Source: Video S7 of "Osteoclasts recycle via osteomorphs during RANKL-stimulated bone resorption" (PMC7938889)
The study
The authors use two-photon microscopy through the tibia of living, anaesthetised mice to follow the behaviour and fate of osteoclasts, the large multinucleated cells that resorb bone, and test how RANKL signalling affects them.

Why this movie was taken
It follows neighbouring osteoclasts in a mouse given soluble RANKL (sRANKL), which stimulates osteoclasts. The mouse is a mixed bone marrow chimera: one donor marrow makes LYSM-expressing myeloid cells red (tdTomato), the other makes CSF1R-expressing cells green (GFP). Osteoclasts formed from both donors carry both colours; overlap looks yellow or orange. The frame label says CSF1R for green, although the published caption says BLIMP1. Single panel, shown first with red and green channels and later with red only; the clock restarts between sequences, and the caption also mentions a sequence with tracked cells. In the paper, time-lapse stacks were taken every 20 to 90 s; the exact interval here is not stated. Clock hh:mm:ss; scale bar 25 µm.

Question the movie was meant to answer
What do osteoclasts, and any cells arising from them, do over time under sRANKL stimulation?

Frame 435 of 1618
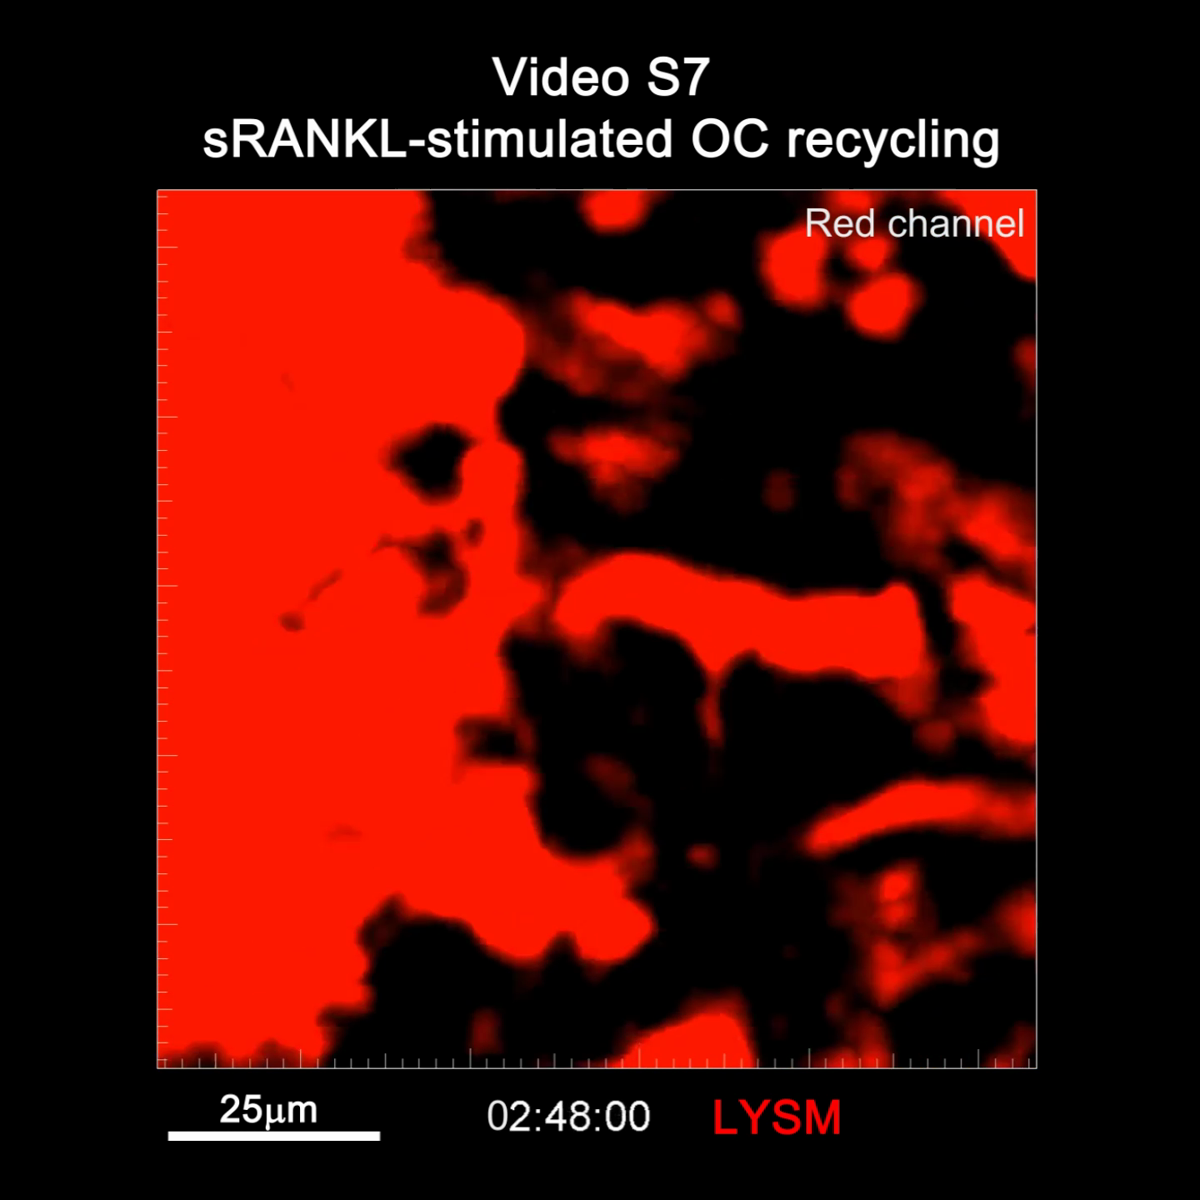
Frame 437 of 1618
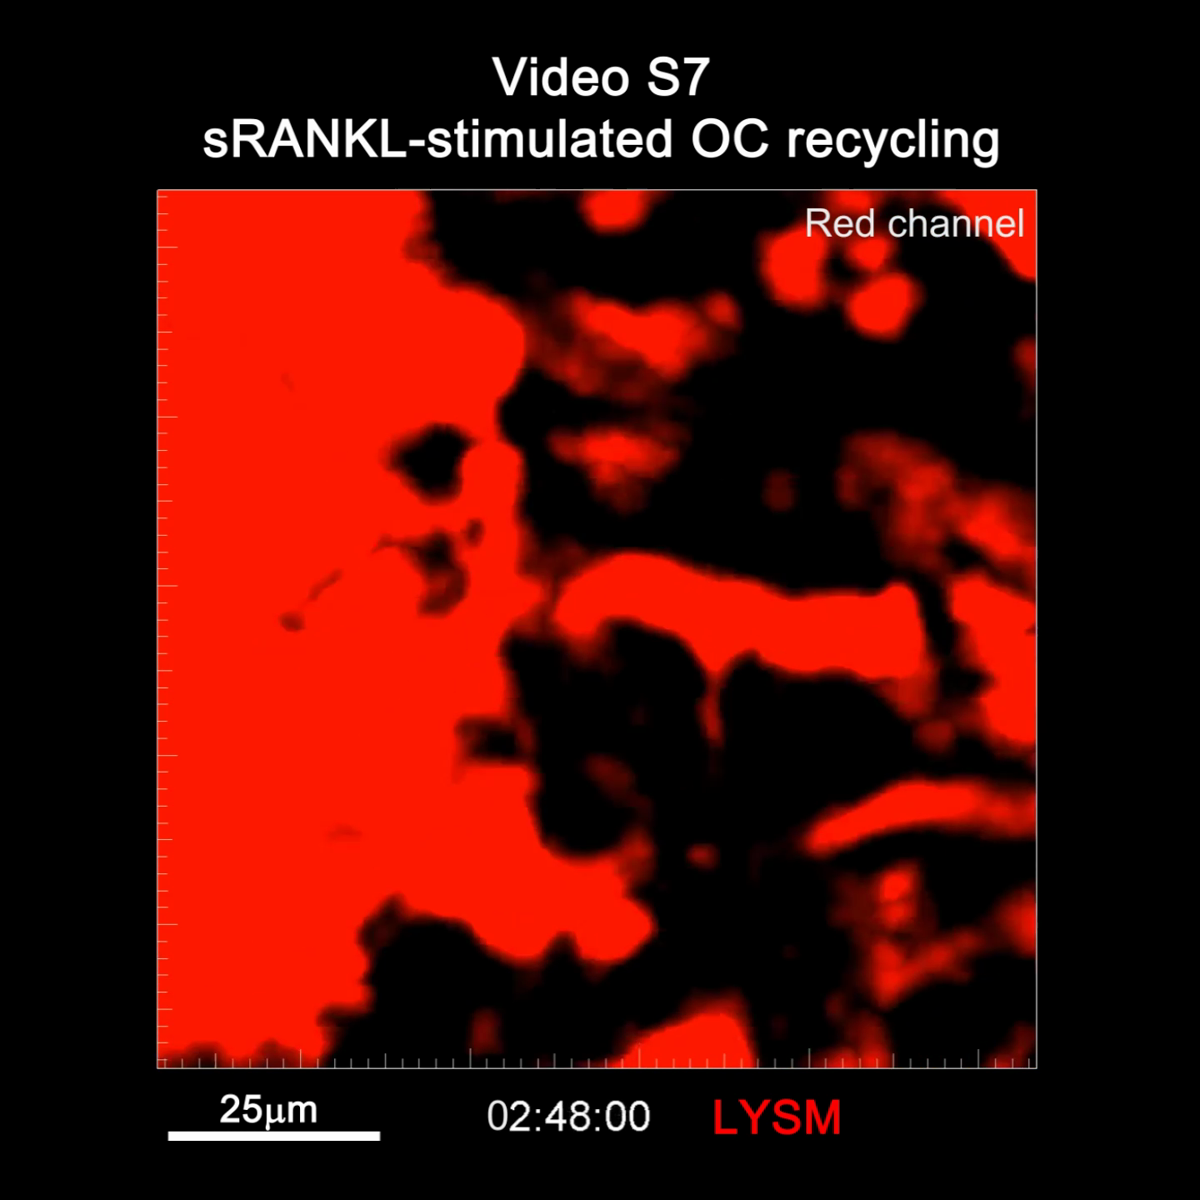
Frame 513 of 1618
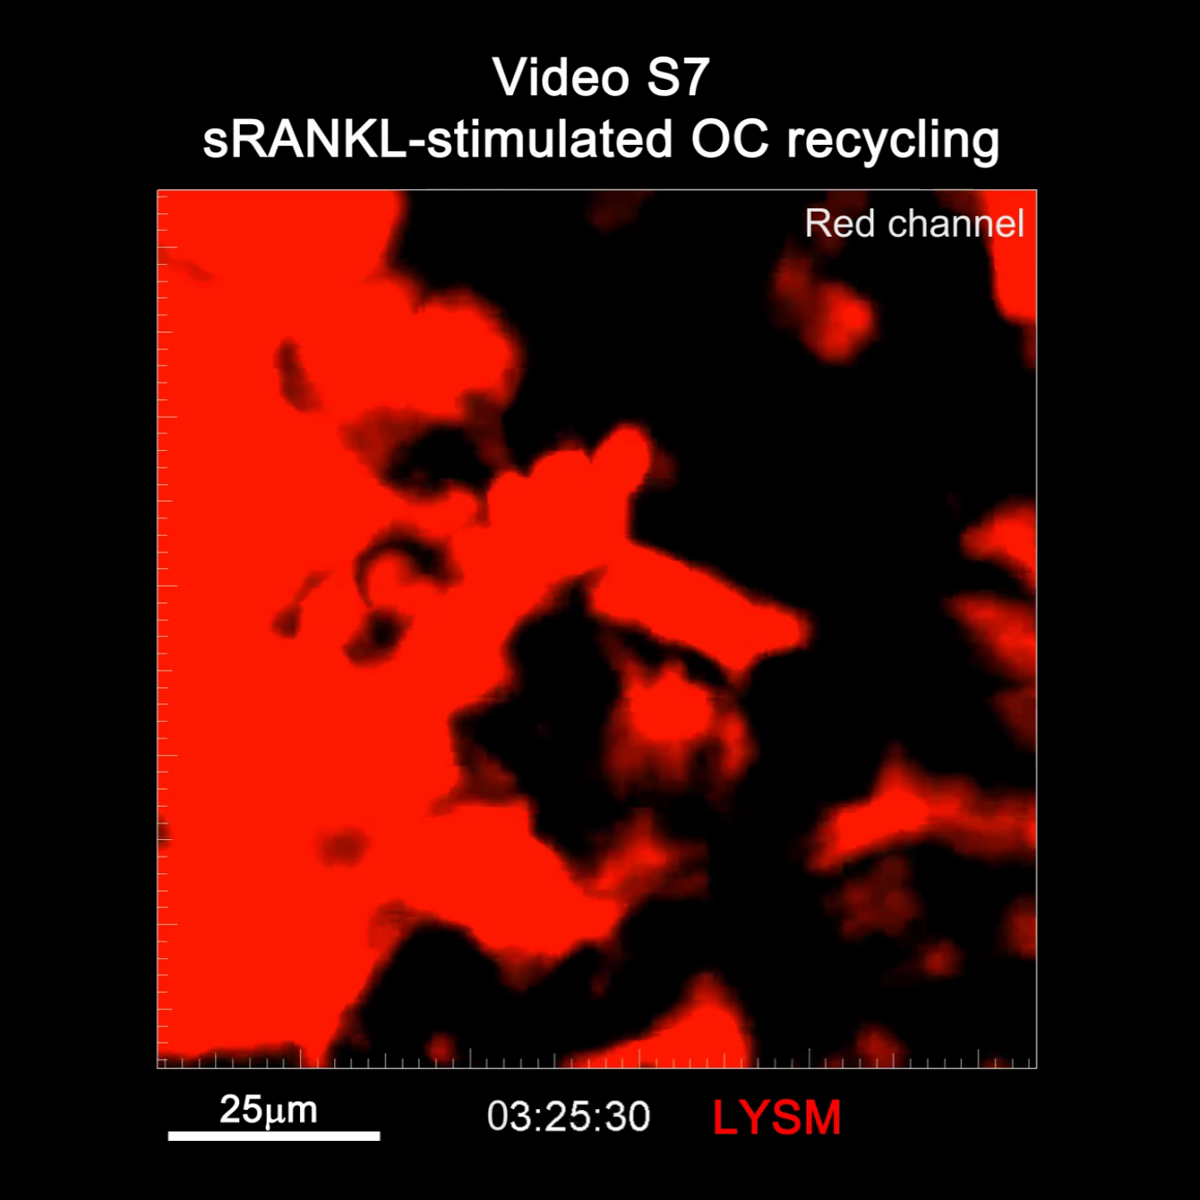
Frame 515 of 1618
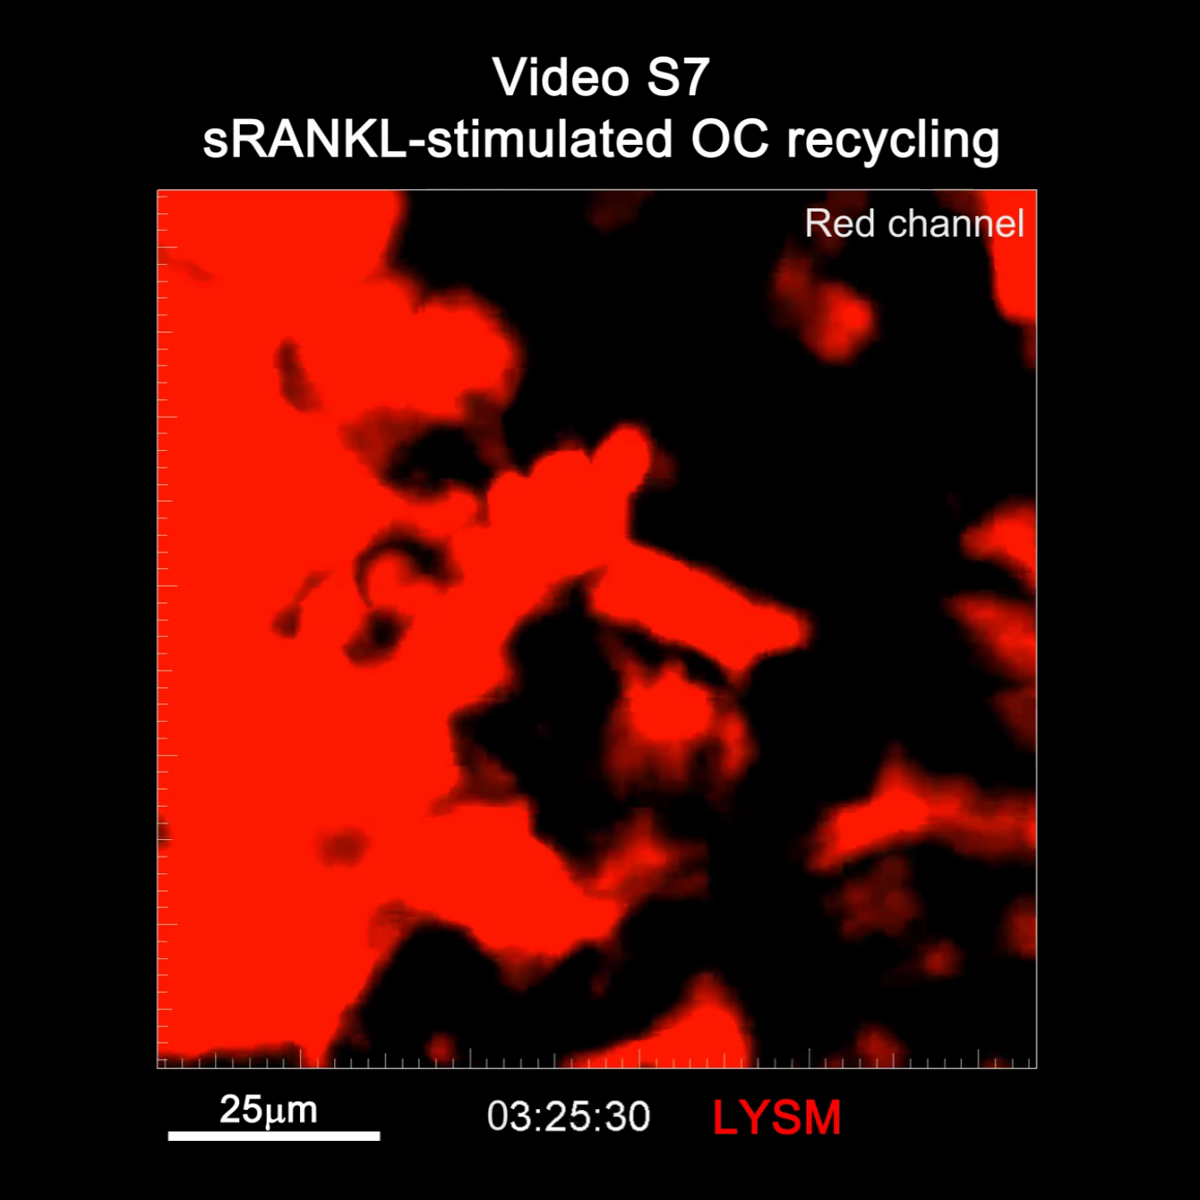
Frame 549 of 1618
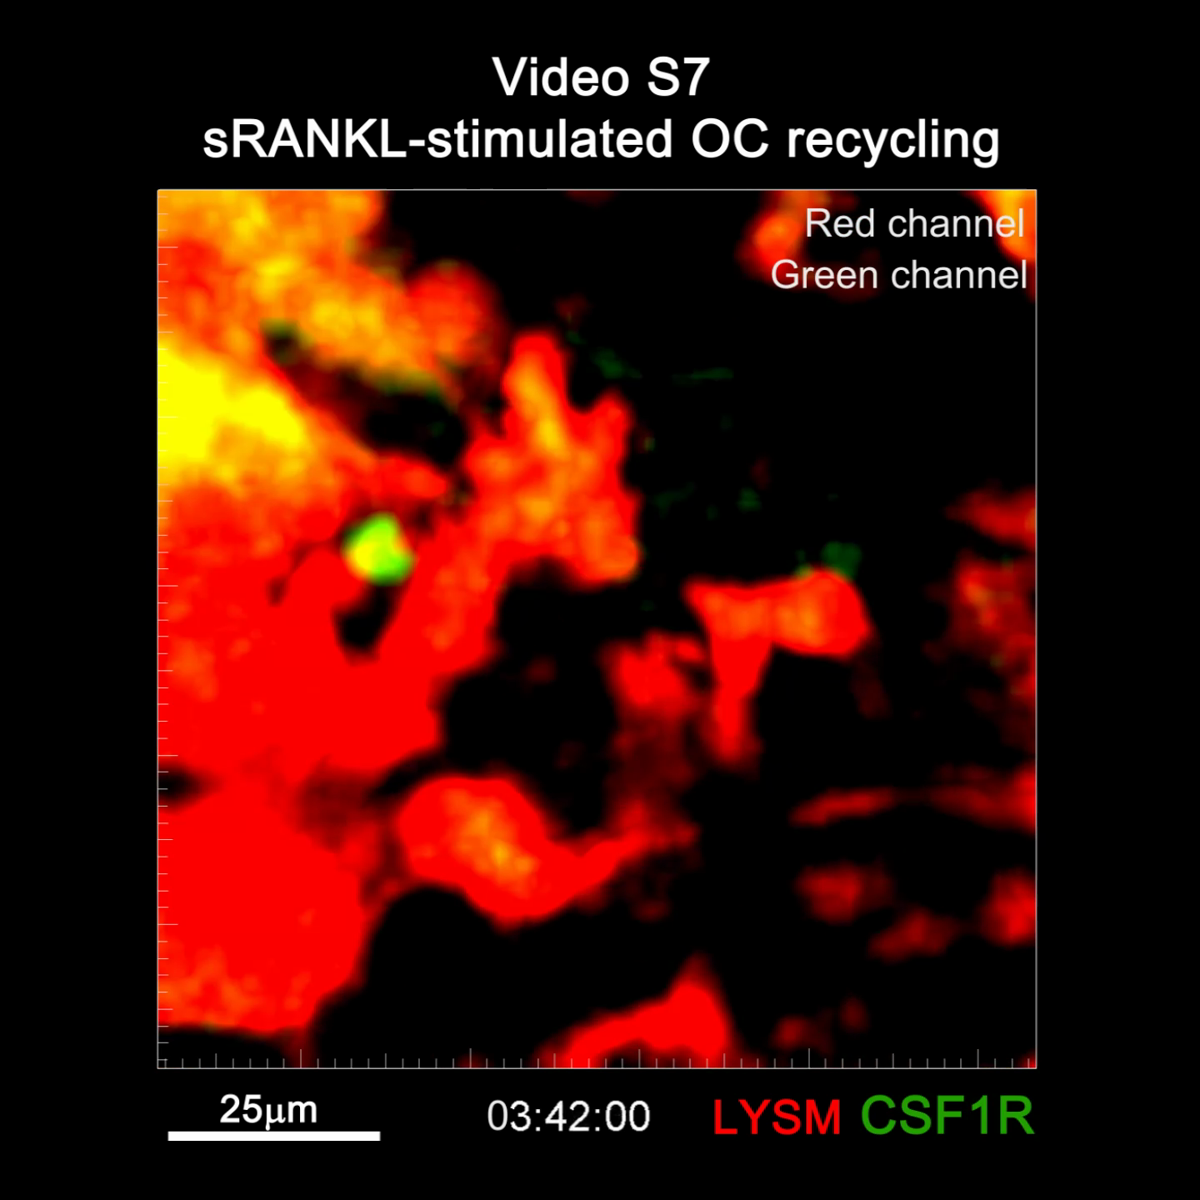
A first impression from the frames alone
The reporter difference survives the apparent re-fusion. The arm rejoins the left mass through a broad base by about 3:07 and its inner part is still joined at 3:42. Yet at 3:42 the inner lobes carry mottled CSF1R-GFP while the left mass next to them shows almost none. Soluble GFP generally spreads over tens of micrometres of open cytoplasm within minutes. A steep difference about 35 minutes after joining is therefore hard to reconcile with simple cytoplasmic mixing. The cells may be only tightly apposed, joined through a pore too narrow to show, or fused with a barrier to mixing. If this holds, 're-fusion' judged from outline may sometimes be reversible adhesion. GFP was not displayed during the joining, and differences in thickness or display scaling could contribute.

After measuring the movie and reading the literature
Patchy green after rejoining cannot test fusion
Part of a bone-resorbing cell that rejoins its parent still looks greener than the parent about 36 minutes later, but some cells that had not just joined look equally patchy, so these display images cannot show whether contents mixed.

First, what could not be tested. No raw, unsaturated stacks are available, green is absent during the joining, and there is no membrane marker or photobleaching. The movie therefore cannot decide whether cytoplasm was shared, and the cause of the green step remains open.

The pattern itself is real, at one junction in one movie. The arm that split from a large osteoclast touches it again at about 3:05 and its red outline stays joined to 3:42, through a projected neck that reaches 8-10 um. At 3:42 its inner lobes show mottled CSF1R-GFP (mean 45 of 255), while the left mass shows almost none (mean 1).

Along the middle of the joined structure green falls from 114 to 44 within 10 um, still inside the lobes, continues at 16-42 down the stalk, and reaches zero 2-5 um before the narrowest point. So most of the fall is not at the junction, but visible green does end near it. Red is saturated throughout, which removes any ratio and would hide a seam.

Comparison with other outlines decides how much this can mean. One of one isolated, measured pre-fusion osteoclast in Video S4 is just as patchy, a steady-state osteoclast in Video S2 is patchy by eye, and both measured paths through Cell 1 before its tracked fission fall to zero green. Two detached daughters show green cores and dark rims, though both come from the same recent events. The Methods describe filtering and thresholding.

Other measurements pull the other way. The left mass lacks green even deep inside, so thinness is not enough. Five of five outlines measured in Video S5, one in S4 and the final large cell in S8 are much more evenly green. A movie-specific display floor could explain this, and so could real differences between cells. None of the control outlines is proven to be a single cytoplasm.

I conclude that the difference is not diagnostic of failed mixing. Ordinary uneven GFP as displayed is most likely (about 70%, inferred). Reversible adhesion and slow mixing each keep about 12%. Nor does the movie prove that fusion occurred.

The source paper prints the end-point image in Fig. 4A and calls the event fusion; the passages read do not discuss mixing. Return and re-fusion of separated osteoclast bodies is known in vitro (PMC3349023), and broad contacts before membrane merger are reviewed in PMC7554939. Little is left as new.

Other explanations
1. Tight apposition, z-overlap or reversible adhesion (about 12%). For: joining was judged from outlines; a distal piece leaves about 20 min later; visible green stops near the neck; left mass lacks green even in its core. Against: equal steps occur in 1 measured pre-fusion cell and within Cell 1 at 0:00; no seam could be seen in saturated red.
2. True fusion with slow or restricted mixing: narrow real pore, GFP kept near its source nuclei, cytoskeletal barrier (about 12%). For: mottled graded green in lobes. Against: projected neck is 8-10 um, though a projected width is not a pore width; no direct test.
3. Overlying GFP+ macrophages (about 3%). For: green-only objects in the field. Against: green follows lobe shape.
4. Photobleaching: untested; alone it would not make a local step.
Remaining about 3%: other.

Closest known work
Nearest opened: PMC7938889 (source; passages and figures): same event called recycling; GFP mixing not analysed in what I read. PMC3349023 (passages opened): in vitro osteoclast fission, with just-separated bodies returning and fusing again; same separation and return, different setting, no reporter-mixing test in the passages. PMC7554939 (passages opened): review; broad zipper-like contacts precede membrane merger and pores then expand, so long apposition is plausible; no in vivo GFP test. PMC6033910 (search abstract only): red-to-green Cre reporter of osteoclast fusion. PMC2722729 (search abstract only): restricted mRNA movement in muscle syncytia. Left as new: only an uneven end-point GFP image at one junction, which is already printed in Fig. 4A; no new mechanism is shown.

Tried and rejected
Thickness alone as the cause: rejected for the left mass, whose core more than 5 um from the edge is still green-free. Stricter neck measure (red >245): 1-6 um, fluctuating with compression, not usable for or against a narrow pore. GFP/tdTomato ratio and seam search: impossible in saturated red. Green in the orange daughter (p90 75) against none in Cell 2 at 0:00: not used as proof of mixing, because identity and GFP source are unknown. Most threshold components in other movies merge several cells and were not used as single-cell evidence. Literature search limited to openly licensed papers.

